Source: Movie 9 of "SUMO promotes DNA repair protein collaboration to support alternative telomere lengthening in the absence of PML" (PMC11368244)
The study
The authors use human U2OS cancer cells, which maintain telomeres by the alternative lengthening of telomeres (ALT) pathway, with the PML gene knocked out. They test what the small protein modifier SUMO and DNA repair proteins do in these cells, using a chemical dimerizer (TFH) that links an eDHFR-tagged protein to a Halo-tagged one.

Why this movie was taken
It examines how the repair protein Rad52 behaves away from telomeres when linked to HOtag3, a synthetic hexamer that raises the number of possible interactions between molecules. Left: composite of Rad52 (magenta) and HOtag3 (green); middle: mCherry-eDHFR-Rad52 alone; right: 3xHalo-GFP-HOtag3 alone. Dimerizer was added after the first time point. The clock is in minutes, from 1.512 to 132.762; the methods give 5 min intervals for movies. Spinning-disk imaging, z-slices 0.5 µm apart over 8 µm. Scale bars 5 µm. A white box marks a region the authors chose to follow.

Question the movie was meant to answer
Does the distribution of Rad52 and HOtag3 in the cell change after the dimerizer is added, and if so how, where and when?

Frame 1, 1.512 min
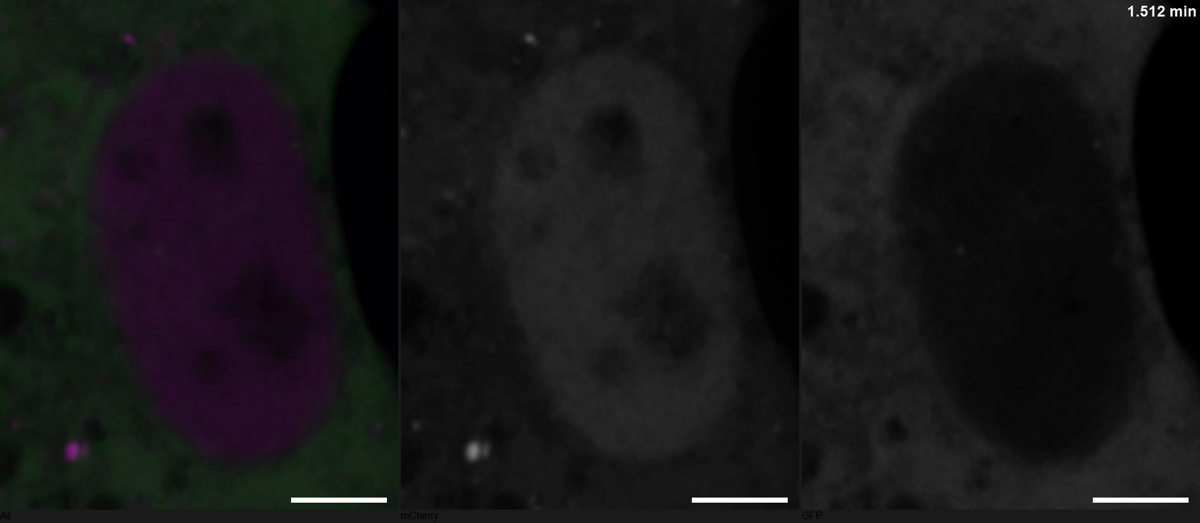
This U2OS cell carries two proteins that so far have no engineered link, and they occupy separate compartments. Rad52 is a ring-forming repair protein that binds RPA-coated single-stranded DNA and anneals strands, an activity ALT cells use in break-induced telomere synthesis. Here mCherry-eDHFR-Rad52 is spread evenly through the nucleoplasm, thinner in the nucleoli, with no clear repair foci in the nucleus. Its nuclear enrichment fits active import through Rad52's own localization signal.

The HOtag3 fusion fills the cytoplasm and is nearly absent from the nucleus. A hexamer carrying three Halo domains and a GFP per subunit is probably too large to diffuse through nuclear pores. The few bright Rad52-channel bodies in the cytoplasm lack matching HOtag3 enrichment, so they are probably lysosomal mCherry or aggregates that predate the dimerizer. One faint HOtag3 speck in the nucleus has no obvious Rad52 partner.

TFH will bind eDHFR at one end and Halo at the other, placing many Rad52 molecules on each hexamer. The test is whether that added valency, without a telomere anchor, makes Rad52 condense. The starting separation adds another question: whether Rad52 carries HOtag3 into the nucleus, or HOtag3 holds newly made or shuttling Rad52 outside.

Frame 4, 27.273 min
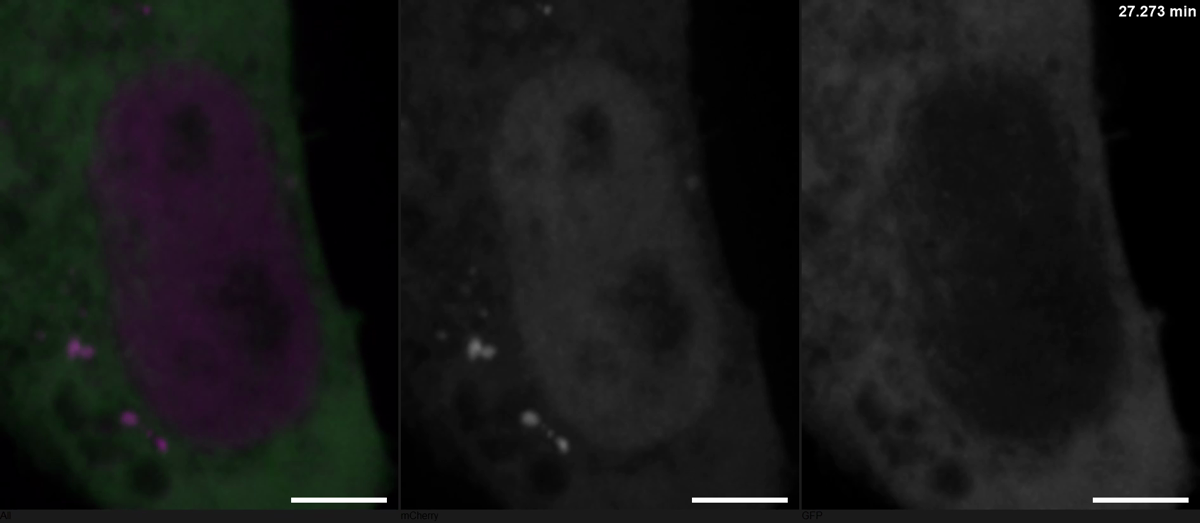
About 25 minutes into the dimerizer experiment, Rad52 and HOtag3 have not condensed, but HOtag3 is probably starting to enter the nucleus. Rad52 stays diffuse through the nucleoplasm and thinner in the nucleoli, without new foci. HOtag3 is still mainly cytoplasmic, yet its nuclear level climbs from about 0.37 of the cytoplasmic level to 0.46-0.50 by 21-27 min.

The nuclear outline is still crisp at 16 and 21 min, when the rise is already under way, and HOtag3 in the nucleoplasm pulls further above that in the nucleoli. Out-of-focus cytoplasm alone would not favour nucleoplasm in this way, though the softer outline at 27 min may add some haze. Rad52's nuclear localization domain [PMC12002259] could carry linked hexamers in.

Slow TFH entry is an unlikely explanation for the lack of condensates: in the study's companion cell, Rad52 is already on telomeres in the first frame after dimerizer, at 28 min. More probably, the nuclear envelope limits how fast Rad52 meets the hexamer, and complexes inside are still too dilute to condense. Diffuse signals cannot show whether the two proteins are linked.

The cytoplasmic Rad52-channel bodies regroup beside the nucleus, still without clear matching HOtag3. This mobility favours vesicles such as lysosomes over dimerizer-built condensates.

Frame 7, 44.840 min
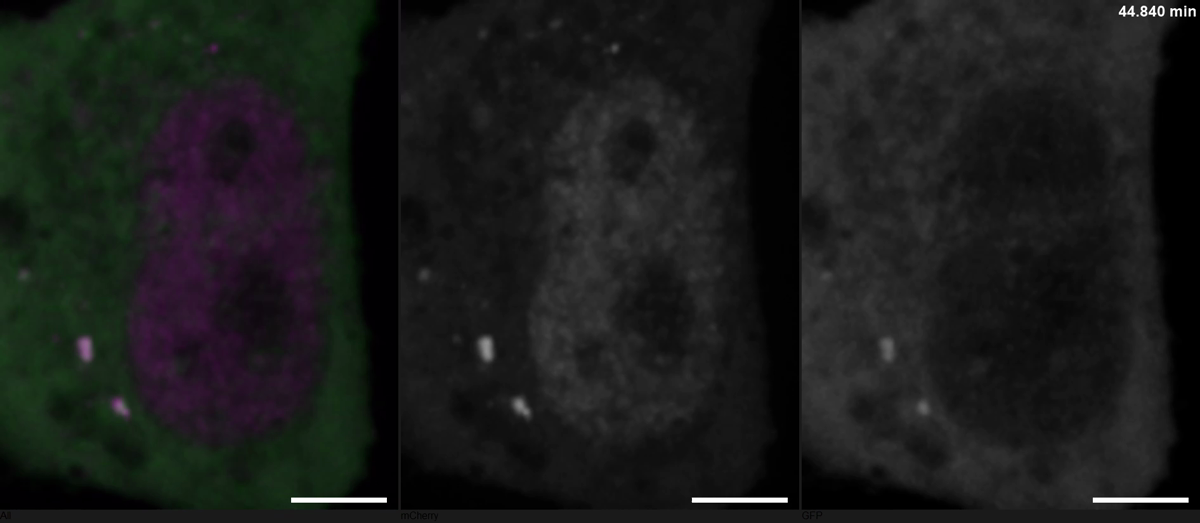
HOtag3 now gathers on the cytoplasmic Rad52 bodies beside the nucleus, the first clear co-enrichment since dimerizer was added. It is faint but visible on both larger bodies at 33 min, and its excess over the surrounding cytoplasm roughly doubles by 39 min and rises a little more by 45. Because these bodies already carried Rad52 signal, TFH is probably recruiting hexamers to Rad52 exposed on them. This weakens my reading of them as lysosomes with mCherry sealed inside: an aggregate or surface-bound Rad52 fits better, though autophagic uptake of both proteins remains possible. In the lower body the two signals only partly overlap, from uneven mixing or movement between exposures.

Inside the nucleus, Rad52 turns from smooth to finely mottled by 45 min, without discrete foci. This could be early clustering, but one frame cannot exclude a focus change. HOtag3 in the nucleus has risen to about 0.6 of the cytoplasmic level and stays lower in the nucleoli, which fits continued entry. The rise is not all import: the nuclear outline blurs around 33-39 min, and a paler band across the nuclear waist is probably cytoplasm in a fold of the envelope.

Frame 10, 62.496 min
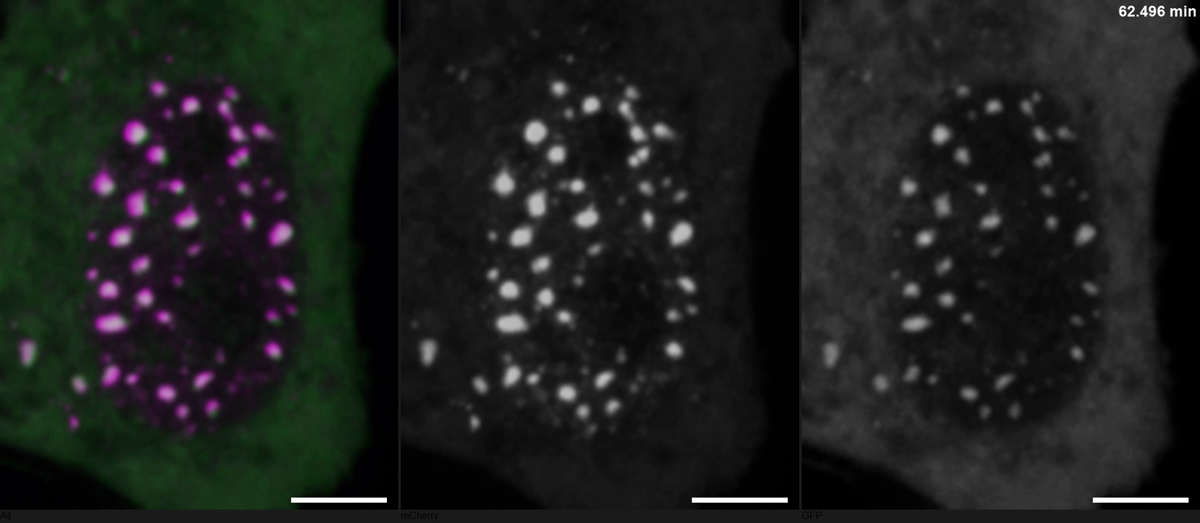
Rad52 now condenses throughout the nucleoplasm together with HOtag3. After more than 40 min of near-uniform distribution, Rad52 resolves into many fine, partly connected clusters by 51 min, discrete bodies by 57, and larger, rounder bodies by 62, while the nucleoplasm between them loses over a third of its Rad52. HOtag3 appears as faint specks at 51 min and brightens in the same bodies, so the added valency is probably driving assembly without a telomere anchor. The lag followed by rapid conversion fits a concentration threshold for phase separation. Coarsening suggests fusion or ripening, and the rounding suggests liquid-like behaviour, although individual mergers are hard to follow at this interval. Nucleoli remain free of condensates.

The envelope delayed the partners' meeting but did not prevent it, and the mottling at 45 min was probably the onset. Counting the condensates, HOtag3 in this plane of the nucleus now averages about 0.7 of the cytoplasmic level, against 0.4 before dimerizer. A small resident pool being gathered up would not raise that average, so hexamers have probably been imported, perhaps on Rad52's localization signal. Much HOtag3 still stays diffuse in the cytoplasm.

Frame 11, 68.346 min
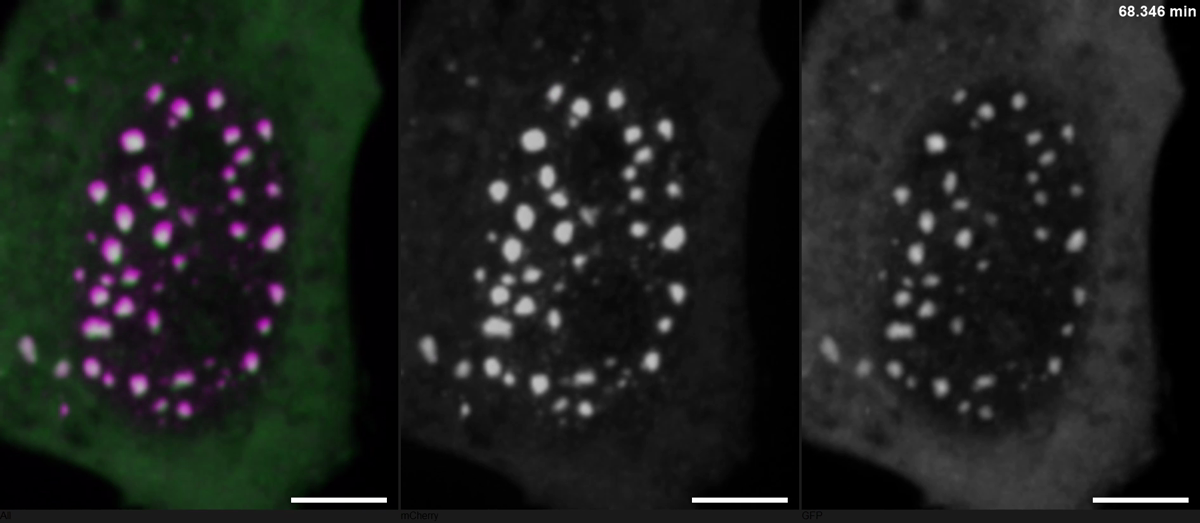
The Rad52-HOtag3 condensates have passed from rapid assembly into slower maturation, while HOtag3 keeps loading into them. Most large nuclear bodies at 62 min have a plausible counterpart at 68 min, but they are now smoother and fuller. Two that carried pointed tails have become compact ovals, and fewer fine specks lie between them. Surface tension is probably pulling in these irregularities, while small clusters merge with larger bodies or lose molecules to them; specks leaving the imaged depth could add to the loss.

The material is not instantly fluid: the elongated body near the nuclear edge stays elongated with a hint of two lobes, perhaps two touching droplets that have not fused. I see no clear merger of large bodies.

HOtag3 rises in the same bodies, by about a third in one large isolated condensate that grows far less in area, while cytoplasmic HOtag3 hardly changes. Its similar offset from Rad52 in many of them suggests movement or misalignment between channels, not layered droplets. Nucleoli still exclude the condensates, and the perinuclear co-enriched bodies persist.

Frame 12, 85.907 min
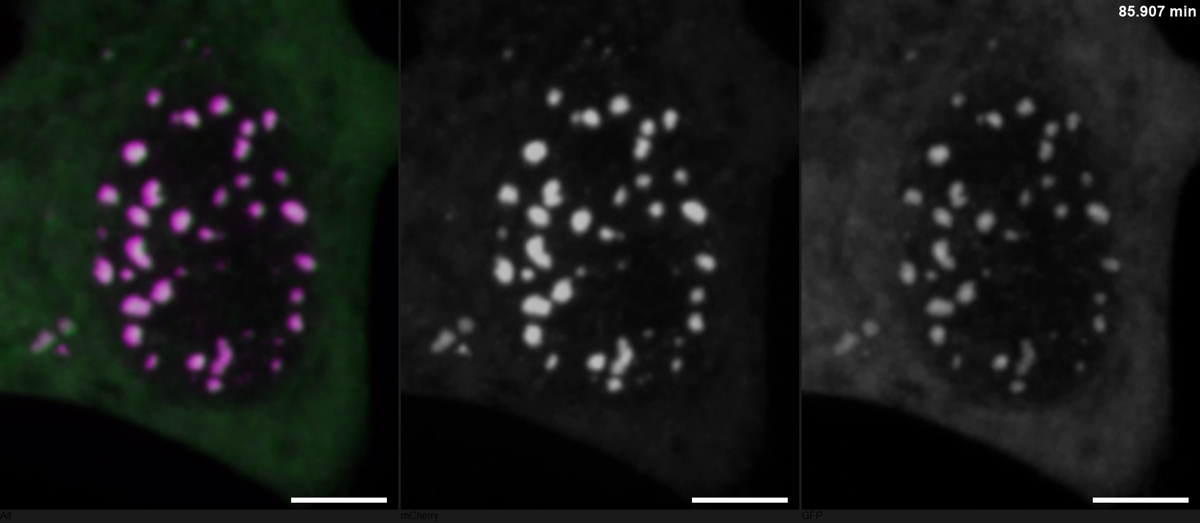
The Rad52-HOtag3 condensates keep coarsening, but slowly and without all becoming round. By 86 min fewer fine specks remain between the large nuclear bodies, and several bodies are curved or chain-like: a hooked one at the nuclear flank and a long, bent one near the lower pole. These are probably neighbours that touched and have only partly fused. The two-lobed body from 68 min seems to persist as a smoother oblong, consistent with slow merging, though the nucleus has shifted enough to make its identity tentative. Dense HOtag3 crosslinking may make the material viscous, or surrounding chromatin may resist rounding.

The cell's lower margin retracts and the nucleus shortens, which probably pushes some condensates together. HOtag3 still coincides with Rad52, and the offset between channels is smaller, further evidence against layered droplets. Nucleolus-like areas stay clear. Diffuse HOtag3 remains abundant in the cytoplasm, so much of the hexamer pool has not joined the nuclear condensates. The perinuclear bodies draw closer together but stay distinct.

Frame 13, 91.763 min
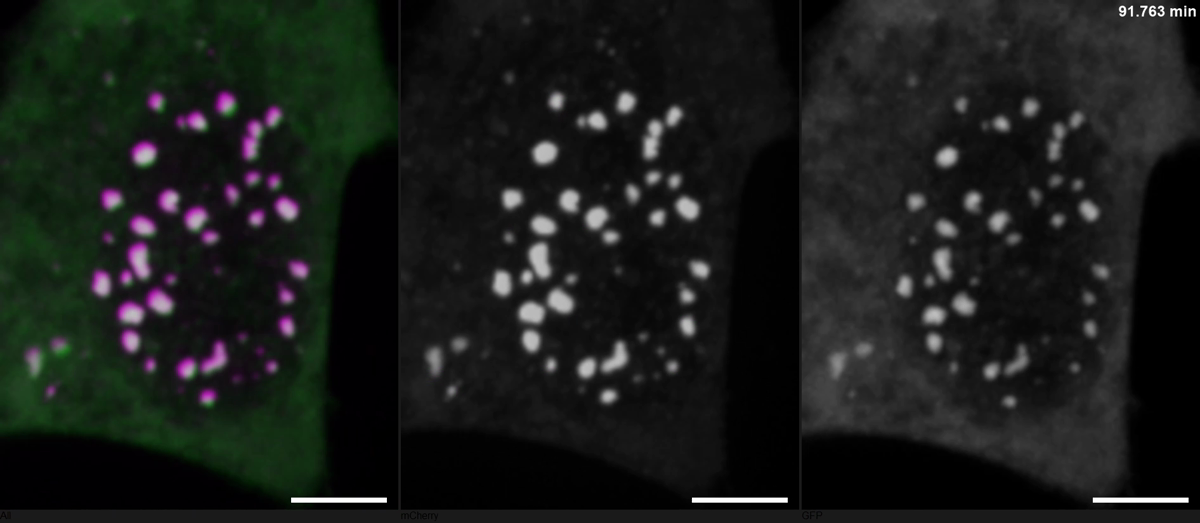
The nuclear Rad52-HOtag3 condensates are now mostly relaxing in shape rather than growing. By 92 min the hooked body on the nuclear flank has shrunk to a nearly round one with a small notch, and the oblong below it is more compact, as expected if surface tension slowly reshapes a viscous material over minutes. The bent body near the lower pole stays bent, so relaxation is uneven, perhaps because chromatin confines it or its crosslinks are stiffer.

Close approach does not guarantee fusion: the small condensate on the polar side that nearly touched this bent body is now clearly separate. In the nuclear middle, a small body approaches a larger one but remains distinct. Several faint specks persist near the lower pole, so ripening is probably slow there.

The cell's side margin retracts toward the nucleus, which may shift condensates. The HOtag3 offset changes direction in most bodies together, again favouring motion between exposures over layering. The perinuclear bodies spread apart, so their earlier approach was not the start of merging.

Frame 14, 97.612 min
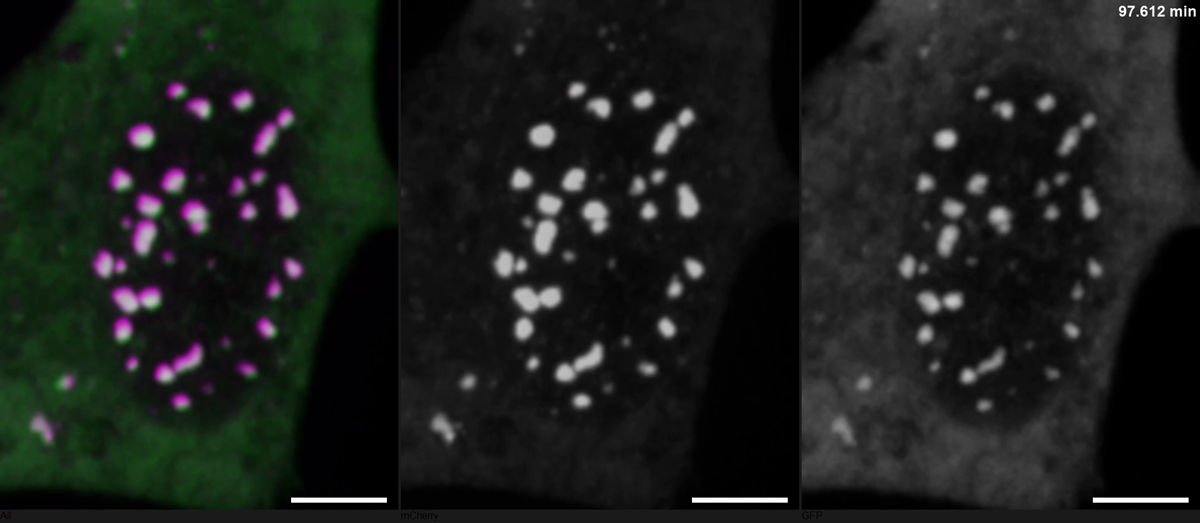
The Rad52-HOtag3 condensates make several new contacts, and their delayed merging suggests that fusion, more than collision, limits coarsening. In the nuclear middle, the small body that stayed apart at 92 min now abuts its larger neighbour, and two large bodies on the nuclear flank touch while keeping a deep notch. The bent body near the lower pole straightens into a rod and meets a different neighbour, the condensate on its flank side. The polar one it had drawn away from at 92 min stays separate, so that near-contact came to nothing.

On the opposite flank, a lobed chain becomes a smoother rod. Nearby, a round condensate lengthens as its small neighbour disappears, a probable merger, though the event itself falls between frames. Fewer specks remain near the lower pole, fitting capture or ripening.

The cell's lower margin spreads again and the nucleus lengthens, which probably moves chromatin and condensates together. The cytoplasmic bodies travel away from the nuclear flank; two remain distinct, and the third may have joined the larger one or left focus.

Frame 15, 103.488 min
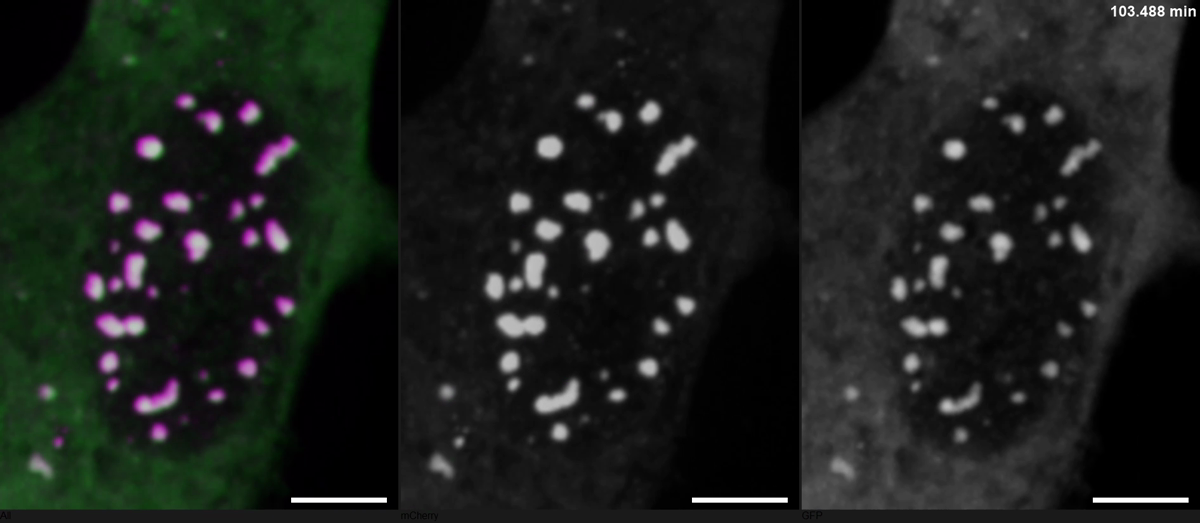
Several Rad52-HOtag3 contacts made by 97 min now progress to fusion, direct support for liquid-like material with slow relaxation. In the nuclear middle, the large condensate and its small neighbour become one teardrop, their cleft gone within about 6 min. Near the lower pole, the rod and the condensate it touched form a continuous curved body, and on the opposite flank another rod joins its small neighbour as a kinked chain. The two large flank bodies still show a waist. Larger droplets relax more slowly, so size may explain part of this difference; local crosslinking or chromatin could explain the rest.

Proximity remains reversible: a small flank condensate leaves one large body and moves toward another, and two larger bodies above it draw apart.

In the cytoplasm, a small third body reappears with strong Rad52 but little HOtag3. Its absence at 97 min was therefore more probably focus or overlap than fusion, and HOtag3 recruitment to these bodies is uneven.

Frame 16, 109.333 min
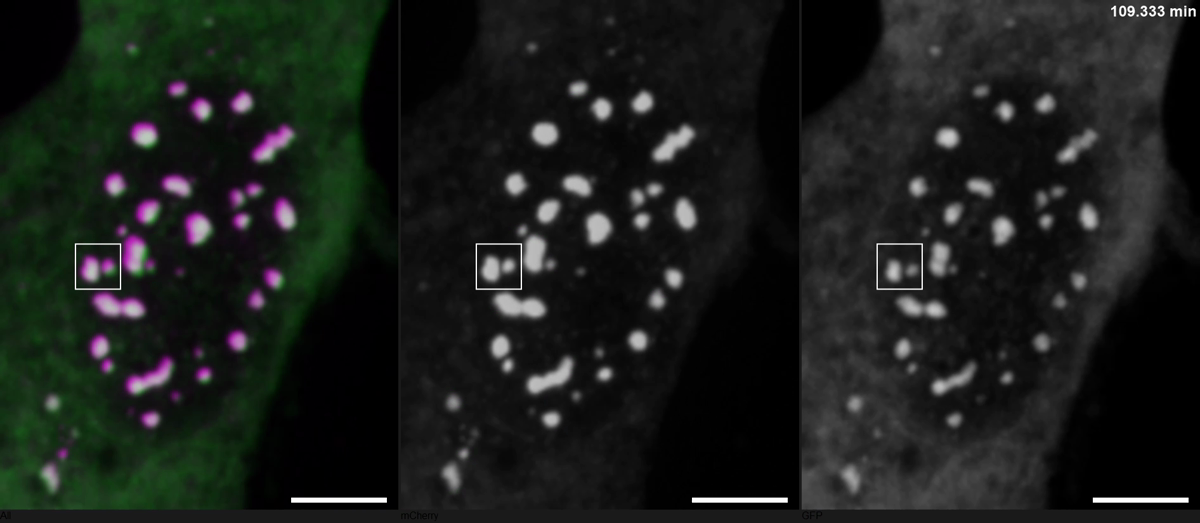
The Rad52-HOtag3 condensates mostly shuffle over these 6 min, with no clear new fusion. In the boxed pair on the nuclear flank, the small condensate moves toward the large body and away from the rod on its other side, but a thin dark gap remains. This reverses its apparent course at 103 min, so it is probably jostling between neighbours with the chromatin rather than being steadily drawn to one. Across the nucleus, another small condensate leaves a large oval and approaches two small ones, also without merging.

Relaxation remains slow. The two large flank bodies keep their waist, the kinked chain stays lobed and the curved body near the lower pole barely changes. By contrast, a lobed body near the upper pole becomes rounder. Long-lasting necks favour viscous or partly gelled material, or confinement by chromatin, over freely flowing droplets.

HOtag3 still marks the same nuclear bodies, and abundant diffuse HOtag3 remains in the cytoplasm, so the partners' distribution has largely stabilized.

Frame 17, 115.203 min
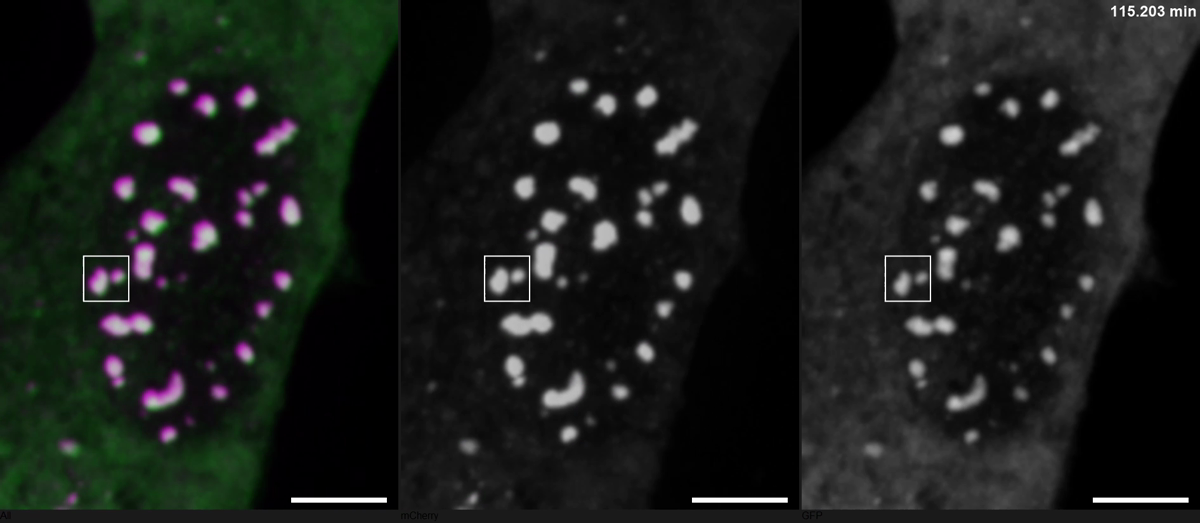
The nuclear Rad52-HOtag3 condensates are still relaxing slowly, with one new contact and no clear completed fusion. The curved body near the lower pole loses its lobed outline and becomes a thicker, slightly shorter hook. Its material therefore still flows, but its bend deepens, so surface tension alone is not setting its shape; surrounding chromatin may be confining it.

On the flank above, a small condensate closes the gap to its larger neighbour and now touches it, leaving a notch. The boxed pair stays apart, and the paired flank bodies swing in orientation yet keep their waist, again placing the delay after contact.

The nucleus lengthens, carrying the lower condensates down while the upper ones barely move. This uneven strain probably causes much of the shuffling, including some of the bending. The cytoplasmic bodies travel farther than the nearby condensates, so they move independently of the nucleus. HOtag3 partitioning is otherwise unchanged.

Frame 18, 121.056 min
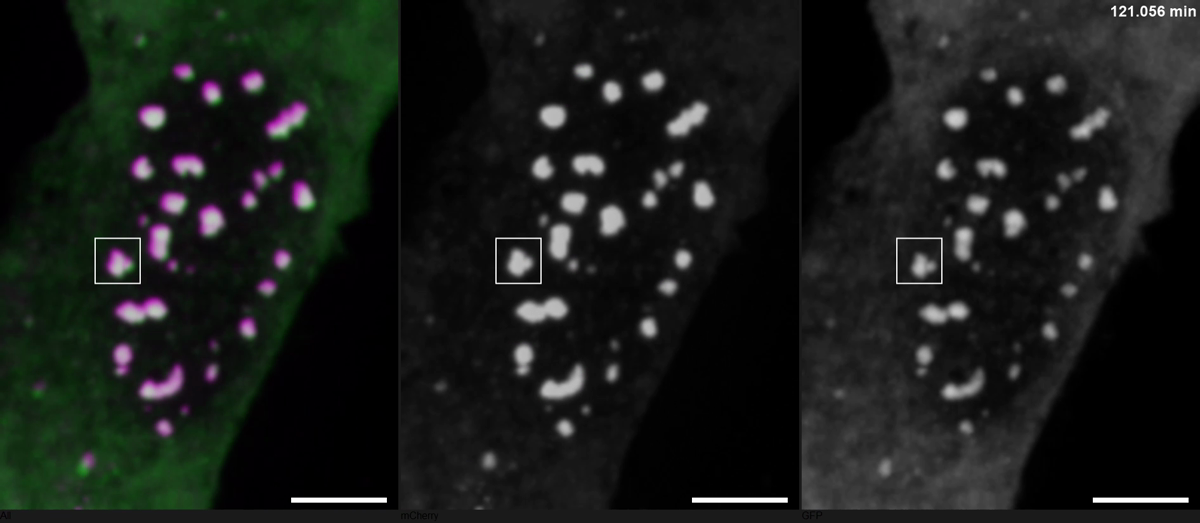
The boxed Rad52-HOtag3 pair on the nuclear flank finally makes contact: the small condensate, separated by a dark gap at 115 min, now sits against its larger neighbour as a side lobe with notches between them. Both channels show the join, though overlap in depth could mimic contact. If it is real, fusion has begun or is about to, and the earlier back-and-forth was probably chance motion ending in capture.

The nucleus narrows at its waist as the cell's side margin retracts, and its upper and middle condensates shift further than those at the lower pole. This deformation probably helped push the pair together.

Elsewhere, older contacts barely advance. The paired flank bodies keep their waist, the kinked chain stays lobed, and the three small condensates opposite remain distinct. One mid-nuclear body bends into an arch and a rounder neighbour gains a notch, so shapes do not simply relax toward spheres; chromatin or local stiffness may deform them. HOtag3 partitioning is unchanged.

